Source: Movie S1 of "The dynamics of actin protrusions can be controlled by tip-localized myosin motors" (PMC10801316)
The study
The authors examine a deafness-associated mutation in the MYO3A motor domain, H442N, using assays with purified protein and experiments in cultured cells, and ask how motor properties relate to the behaviour of actin-based protrusions.

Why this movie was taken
It is a cell-free in vitro motility (actin gliding) assay comparing normal and mutant motor. Purified human MYO3A 2IQ (motor and neck, without the kinase domain, with a C-terminal GFP tag) is fixed to a nitrocellulose-coated coverslip by an anti-GFP antibody. Panel A (left): wild type. Panel B (right): H442N. The bright lines are rabbit muscle actin filaments labelled with AlexaFluor555-phalloidin; the myosin itself is not shown. The activation buffer contains 2 mM ATP and methylcellulose. TIRF microscopy at room temperature (22–23 °C), 1 frame per 10 s; a clock at top right starts at 00:00:00, but its final reading is blurred. No scale bar is shown.

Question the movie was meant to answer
How do actin filaments behave on a surface of wild-type MYO3A and on one of H442N, and does their movement differ between the two?

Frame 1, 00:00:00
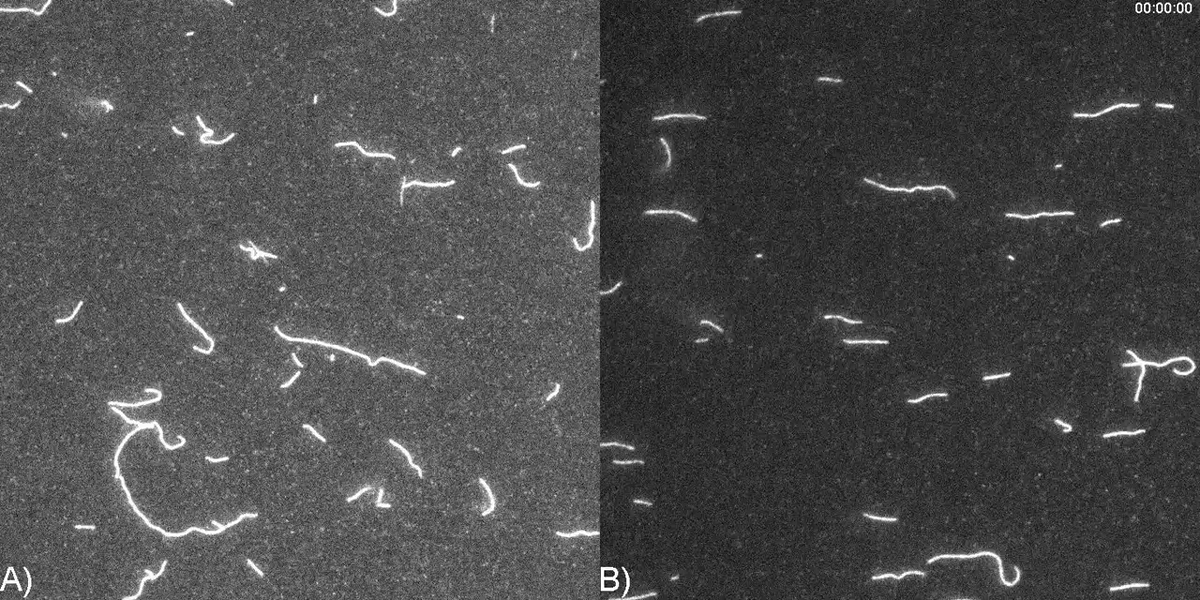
MYO3A is an actin-based motor that, in other work, moves to the tips of stereocilia and filopodia by walking toward actin's barbed ends. Here the geometry is inverted: antibody holds the motor's GFP-tagged tail end on the coverslip, so heads cycling through ATP should push each filament along with its pointed end leading. Many heads share one filament, so gliding speed generally reflects how long each head stays strongly bound after its stroke, often set by ADP release, as well as stroke size and any drag from bound or inactive heads. Removing the kinase domain takes away its autophosphorylation, known to dampen the motor, and methylcellulose keeps detached filaments from diffusing away. Comparing wild type with H442N therefore asks whether the motor-domain mutation alters force-producing cycling.

Both surfaces already hold phalloidin-stabilised filaments, from short fragments to long polymers, sharp within the thin TIRF layer and so close to the motors. Hooks and kinks, especially on wild type, suggest attachment at several points. Filaments on H442N lie mostly parallel, probably aligned by flow during buffer exchange; those on wild type are more varied, perhaps from earlier gliding or different loading. One frame cannot show movement or speed, so this is only the starting position.

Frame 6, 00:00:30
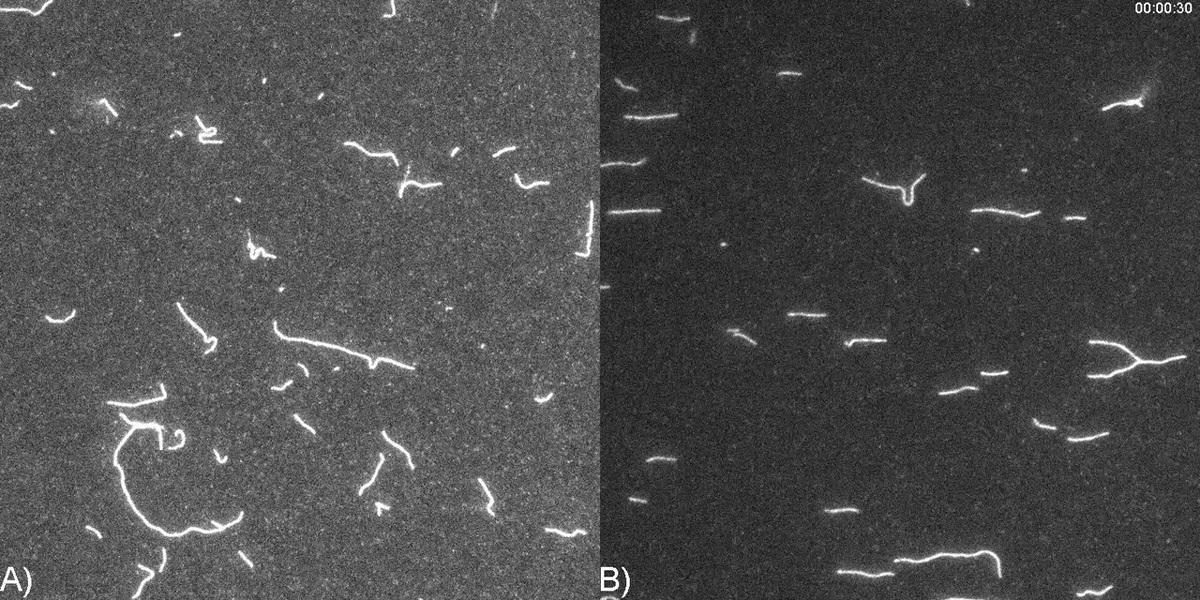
Both motors are active, and H442N is pushing actin faster than wild type. In 30 s most freely gliding H442N filaments travel about half to more than their own length, roughly three times the displacement of comparable wild-type filaments, which creep only a short way. Most H442N filaments head the same way along their shared axis, but a few glide the opposite way past them, and pinned neighbours stay put. That rules out drift or flow as the cause and suggests the filaments share an axis, with mixed but unequal polarity. Trailing ends follow the paths of the leading parts, so hooks straighten out.

Not every H442N filament runs freely. One long filament's front stays put while its rear keeps advancing, so the middle buckles into a growing loop, probably because a non-cycling head or surface defect pins it; a few short ones hardly advance. On wild type, the long filament also keeps its kink in place while its rear end creeps forward.

Faster detachment of H442N after its stroke, perhaps through quicker ADP release, could explain the speed, but greater drag on the wild-type surface would look similar.

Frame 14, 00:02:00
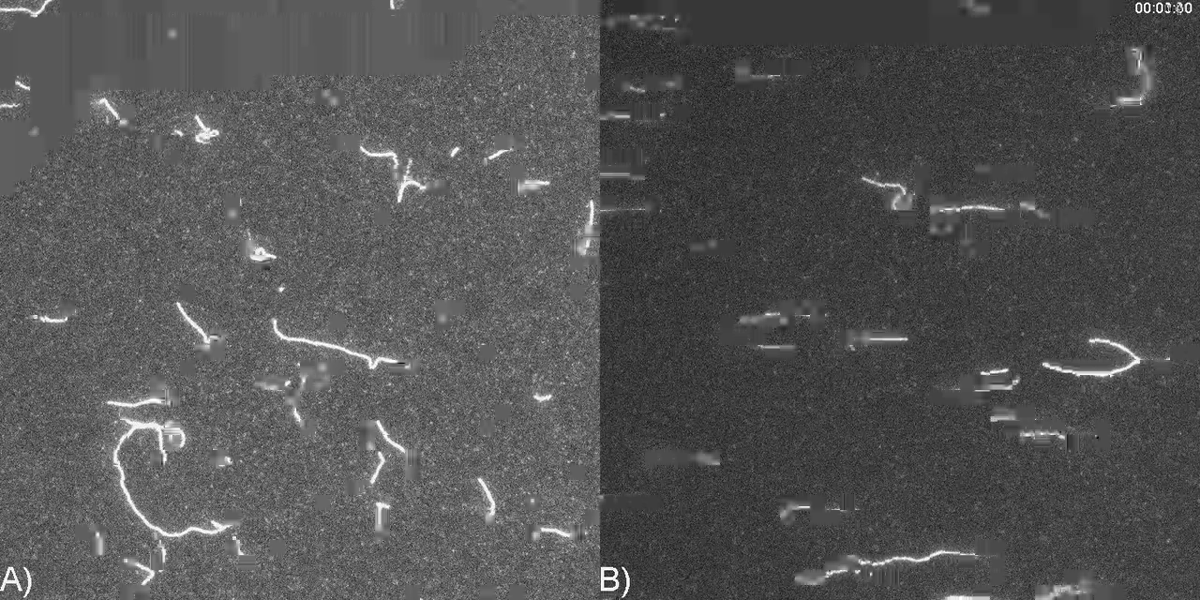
H442N keeps its gliding advantage: its heads move many filaments by about a filament length or more, while comparable wild-type filaments advance roughly a quarter to a third as far. The freely moving H442N filaments shift by similar increments throughout, in both directions along their shared axis, so the difference looks like sustained cycling rather than a brief starting burst. The clock digits are smeared here, but with each 10 s exposure shown twice this is about 01:10, so the interval is some 40 s and the pace is unchanged. Apparent gaps and faint copies are compression remnants, so they are not evidence of severing.

The H442N Y-shaped structure is probably two overlapping filaments, not a branch: one arm lengthens as the shared stem shortens, while the other arm stays put. The pinned filament still holds its front as its free rear arm is drawn into the loop, supporting a local anchor. Another short filament stalls while its neighbour slides past.

Wild-type motors also still work: one free filament creeps along its axis, and the large arc's free end retracts along its own curve. Local drag therefore exists on both surfaces, but the best-moving filaments still favour H442N.

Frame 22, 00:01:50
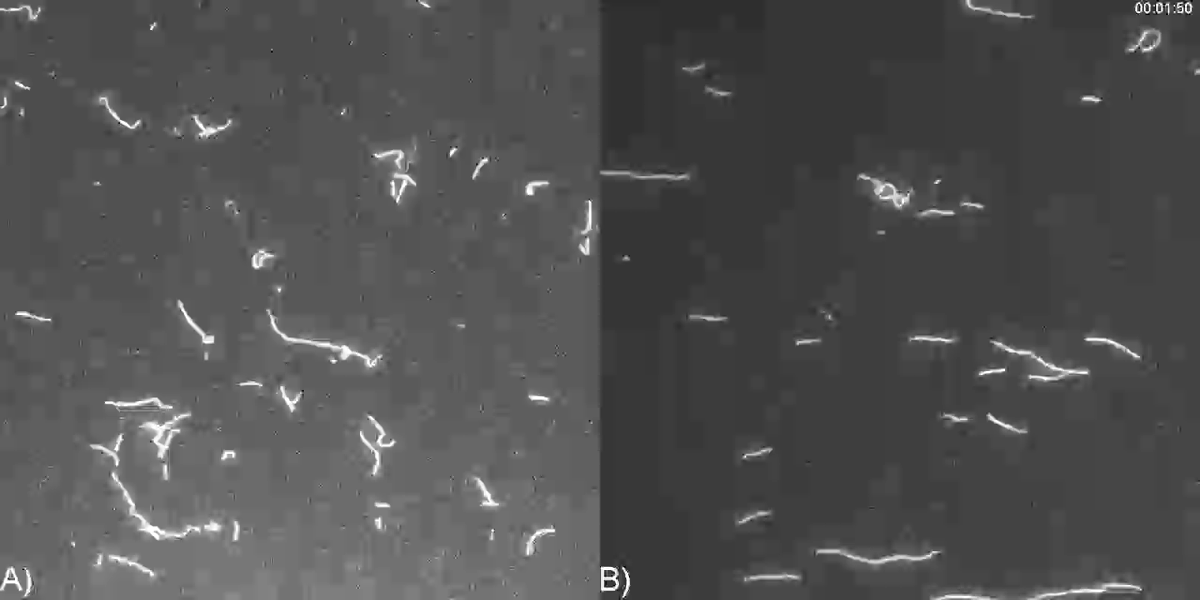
H442N keeps driving actin faster than wild type: free H442N filaments slide by half their length if long and more than a full length if short, in both directions, while a comparable short wild-type filament advances about a third as far.

The H442N Y has separated into two filaments, confirming overlap rather than a branch: one glided clear while its partner barely moved. The pinned H442N filament has wound into a knot of small loops as its rear arm shortened, with its front still in place. Heads behind the anchor evidently kept pushing, storing the motion as bending. A long neighbour gliding the same way has probably run into this knot: its rear now trails just outside, so not every strand in the tangle need belong to the pinned filament.

On wild type, the long filament's tail draws in toward its kink, where actin gathers into a bright clump. The large arc has probably broken at its upper bend. Its rear part now ends in a spur that splays outward, leaving the old curved path empty; the spur was emerging before the image refreshed. Motors pulling against an anchor would explain this, although a crossing filament remains possible.

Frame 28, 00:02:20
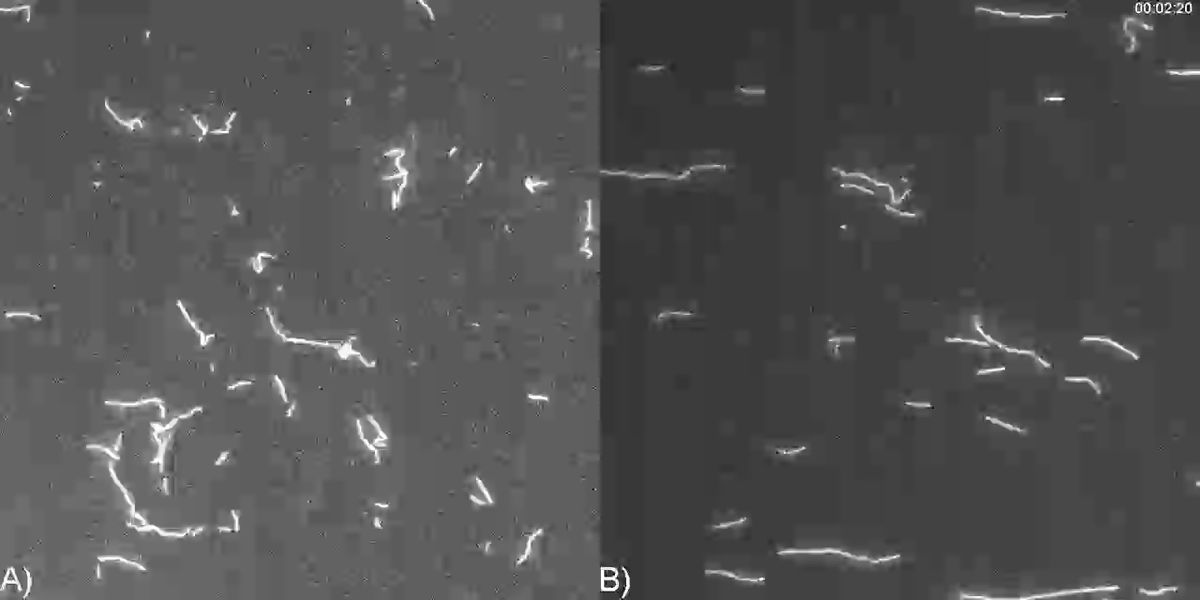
H442N heads keep cycling steadily: free filaments, from short fragments to some of the longest, advance by nearly the same distance in both directions. Speed that does not rise with length suggests that enough heads hold even short filaments and that motor kinetics, rather than head number, sets the pace. Wild-type heads still work, but one short free filament covers only about a third of that distance, and another longer filament slowly steers its end around a bend.

The H442N knot is opening. Its long-held front starts to move at about 02:00 and is near full pace by 02:10, and the tight loops are pulled out into a longer strand, so the anchor has let go. A second, separate strand comes out beside it, probably the front of the neighbour that ran into the knot. The separate ring also opens into an arch, then a hook. Several neighbours remain almost stationary, so local pinning persists.

On wild type, the rear part of the large arc creeps forward until its leading end meets the slower spur, closing the gap at the bend. At its tail the filament is parting into short pieces, some of which are left behind, so breakage there looks likely.

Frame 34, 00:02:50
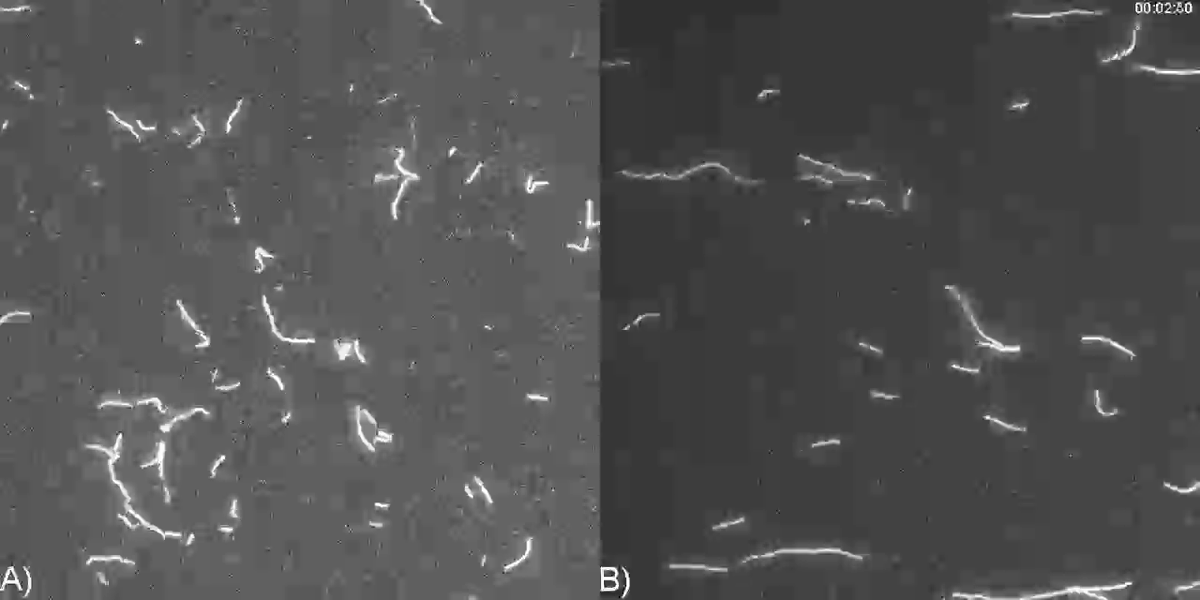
H442N motors keep pushing free filaments of all lengths by similar steps in both directions, about three times as far as a free wild-type filament creeps, so ATP-driven cycling is not running down. Two crossed H442N filaments slide past each other in opposite senses. The longer one's front steers off the shared axis and its rear follows, as expected if each filament's own polarity sets its direction. A bent short filament also turns sharply, probably because its flexible tip wanders before the next heads catch it. A few neighbours stay pinned.

The former H442N knot now lies as several separate pieces. The released filament has snapped at its sharpest bend: its long front part glides off at full pace while a short stub stays where the knot was, so its tail was probably held while motors pulled on the rest. Two other pieces moving away are probably parts of the neighbour that had run into the knot.

On wild type, the kinked filament's front creeps forward and a gap opens between its body and a bright clump, while a short tail piece stays with the clump, so the filament has probably broken there.

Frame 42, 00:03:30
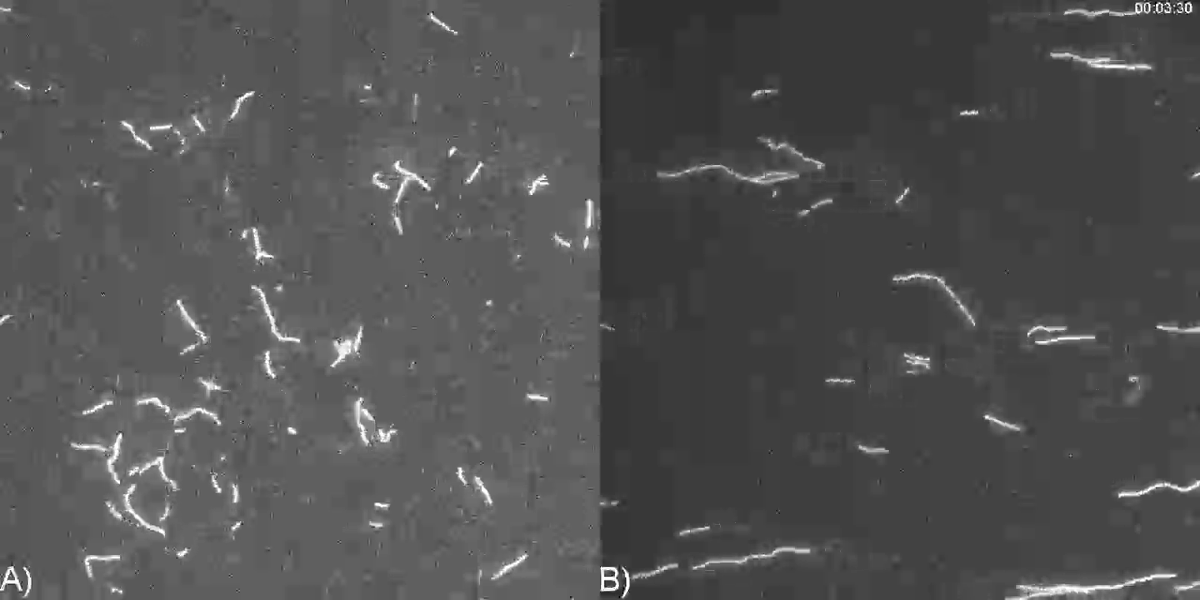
H442N heads keep cycling at an undiminished pace: over 40 s, many free filaments, short or long, again advance by similar steps in both directions, while free wild-type filaments creep roughly a quarter to a third as far. The crossed H442N pair has separated. The longer filament's rear follows its front around the bend, while its partner curves away the opposite way, straightens and slides past an oncoming filament. Close passing without stalling suggests each is driven by its own set of heads, in the direction its polarity dictates. A few short filaments, including the stub left by the knot, remain pinned, and one piece of the former knot zigzags at its leading end, probably because motors push it against local resistance.

On wild type, the kinked filament draws in its tail as its front creeps on, widening the gap from the clump, which stays behind as a separate mass of actin; that supports a break. The large arc has also parted in mid-body by about 03:30. Its front piece continues upward, while the front of the rear piece turns aside on its own path, so this is breakage rather than lost image detail.

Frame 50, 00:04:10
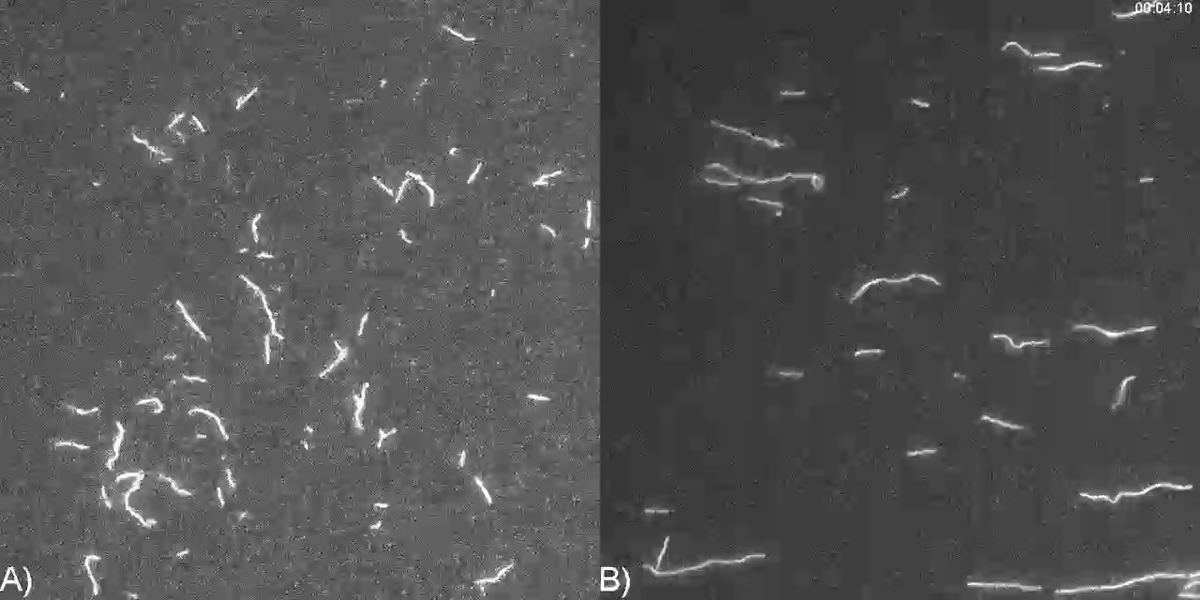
H442N heads keep their pace: free filaments, short or long, advance by similar steps in both directions, while the clearest wild-type movers creep about a third as far. Several H442N filaments show that the leading end sets the path. The long curved one turns its tip aside while its rear follows round the old bend, and a curled one slides through a U-turn. The zigzag piece straightens as it moves on, so whatever resisted it has probably let go.

A possible new obstruction appears on H442N. One long filament's front slows and curls into a small loop while its rear keeps advancing, as if heads behind a fresh anchor were buckling it, although a tip steering into a tight turn would look similar. Two short neighbours stay pinned.

On wild type, the kinked filament's front still creeps forward and its bent tail shortens, so its motors also remain active. A separate short filament creeping up from below has just met its corner. The large arc is now several filaments going separate ways: one runs on upward, another curls inward and pieces of the old tail lie behind, so the arc has broken.

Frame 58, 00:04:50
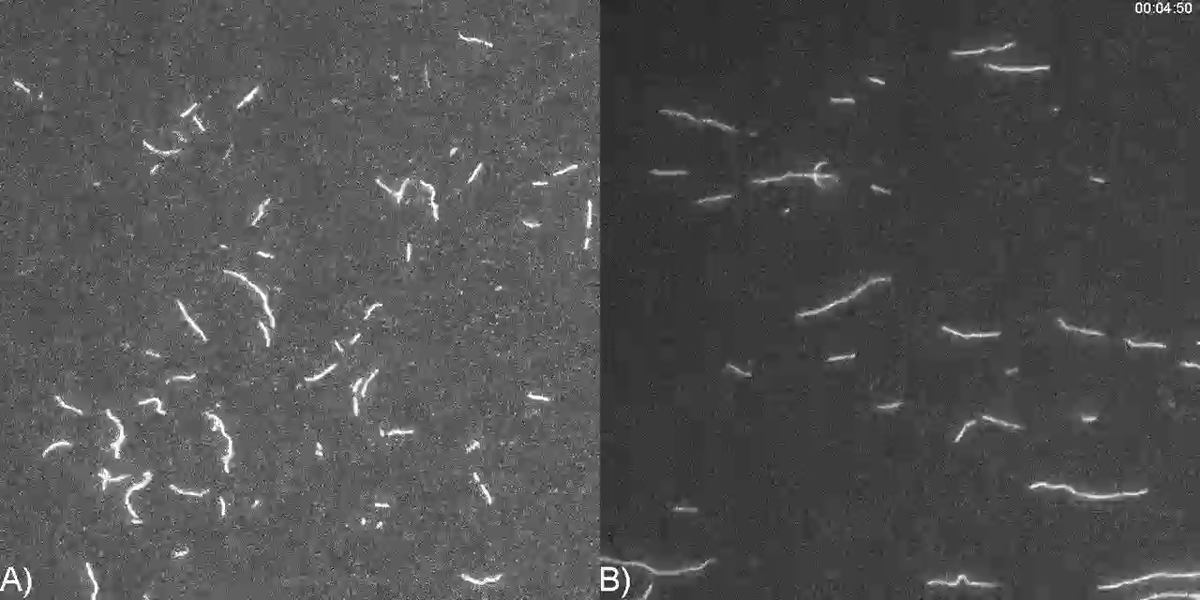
H442N heads keep pushing free filaments at the same pace, roughly 2.5 to 3 times the distance of a clear wild-type mover. What looked like one long H442N filament proves to be two meeting head-on: they overlap, slide past each other and part after equal, opposite steps, so each pool of heads follows its own filament's polarity with little mutual drag. A short filament likewise slides across a longer one.

The looped H442N filament's rear still feeds forward at nearly full pace. Its loop widens, and by 04:50 an end emerges on the far side of its own body. A leading tip that has steered round a full circle and crossed over its rear would do this, so a fixed anchor now looks less likely. Another long filament's front slows as its rear advances, throwing up a small mid-filament buckle, probably a new snag. The stub left by the knot has pivoted and begun to glide, so its anchor was reversible.

On wild type, the kinked filament's front creeps on and it is now a smooth curve, its tail having been drawn round the old corner. The short filament that met it there follows close behind, like a tail but separate.

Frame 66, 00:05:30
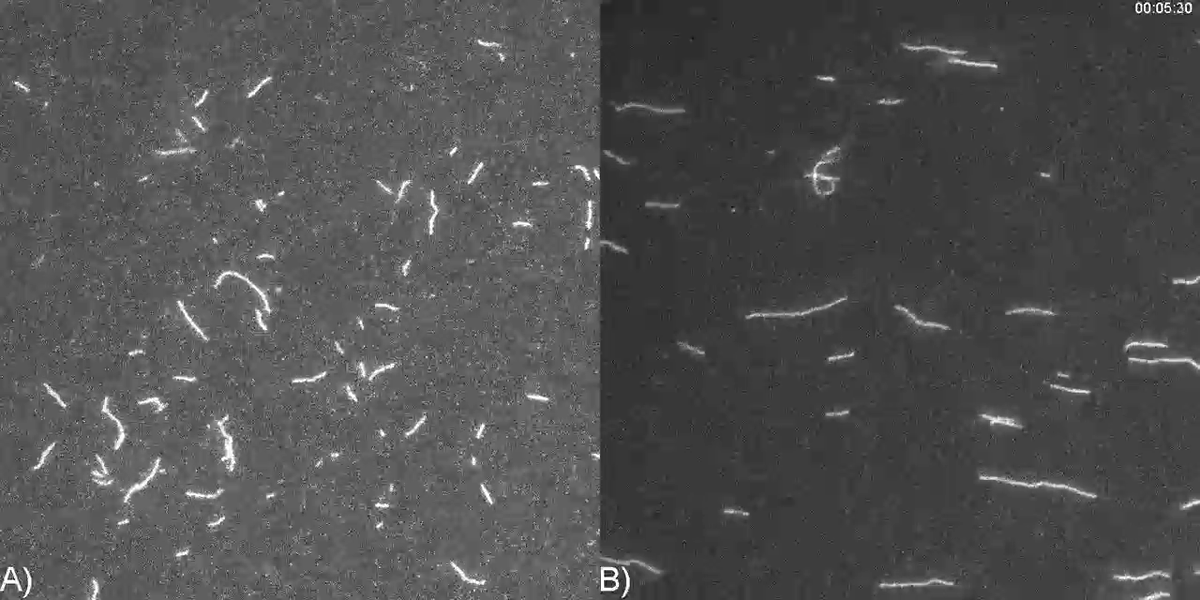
H442N heads still drive free filaments of all lengths by nearly equal steps in both directions, while the clearer wild-type movers cover about a quarter to a third as far. The wild-type heads remain active: the formerly kinked filament, now curved, steers its front further round its arc, and another bent filament straightens as it advances, while a few neighbours stay put.

On H442N, a curled short filament fades to a stub and a blurred streak, then sharpens into a hook and is pulled straight, its tail following its front. Part of it had probably lifted out of the TIRF layer and was then captured again by motors. Elsewhere, one filament slides onto a pinned partner and keeps moving, so contact does not stop it.

The looped filament's rear arm keeps shortening while its emerged end runs on and curls into a second loop beside the first. That favours a steering front that draws the rest along its track over an anchored one. The freed stub glides into the coil and through it. The small mid-filament buckle stayed in place while the filament threaded through and left it behind, with its front at full pace; any snag there was brief.

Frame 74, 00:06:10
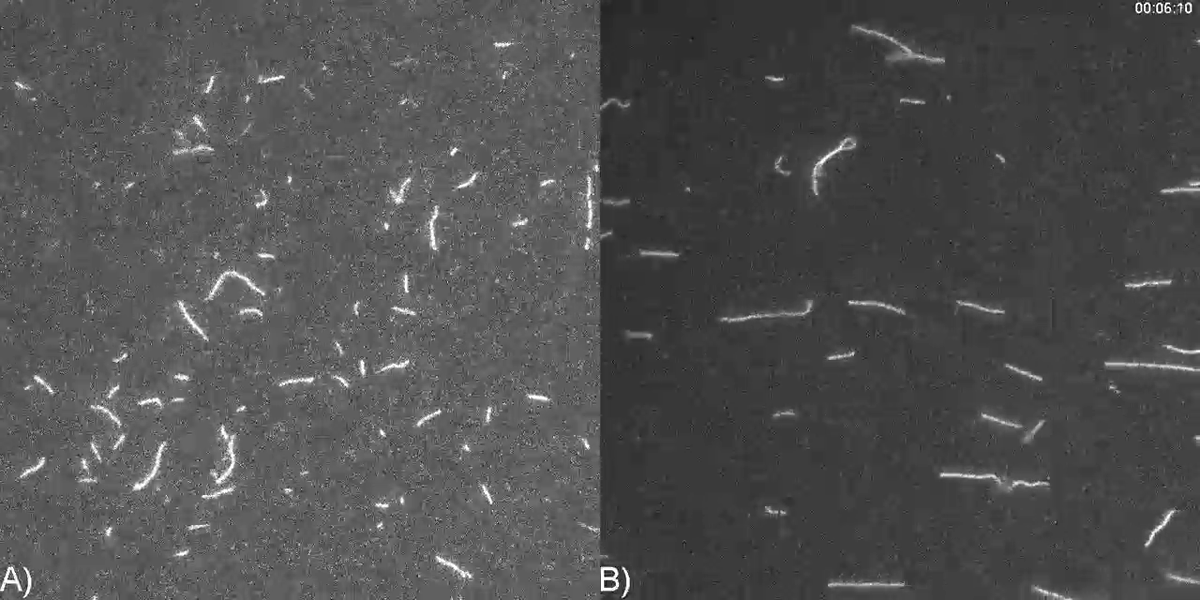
H442N heads keep driving free filaments about three times as far as the clearer short wild-type movers, in both directions, but snags now slow several long ones. One long filament's front slows while its rear advances at full pace, raising a buckle between them. Two others' fronts nearly stop partway through as shorter neighbours keep going; one of them has its rear end turned up. Long filaments touch more of the surface, so they probably meet stuck heads more often.

The looped filament's rear end has been drawn right round the first coil, which vanishes behind it and leaves a straight tail. The coil was thus the track laid down by a circling front, not slack piled against an anchor; the second small loop remains at the other end. The short filament that entered the coil leaves on the far side, so it was crossing and is not a fragment. The mover on the pinned pair has slid off and swung aside, leaving its partner in place.

On wild type, the curved filament's front steers farther round. The short filament that had been following behind it turns aside on a path of its own, so nothing has broken off there.

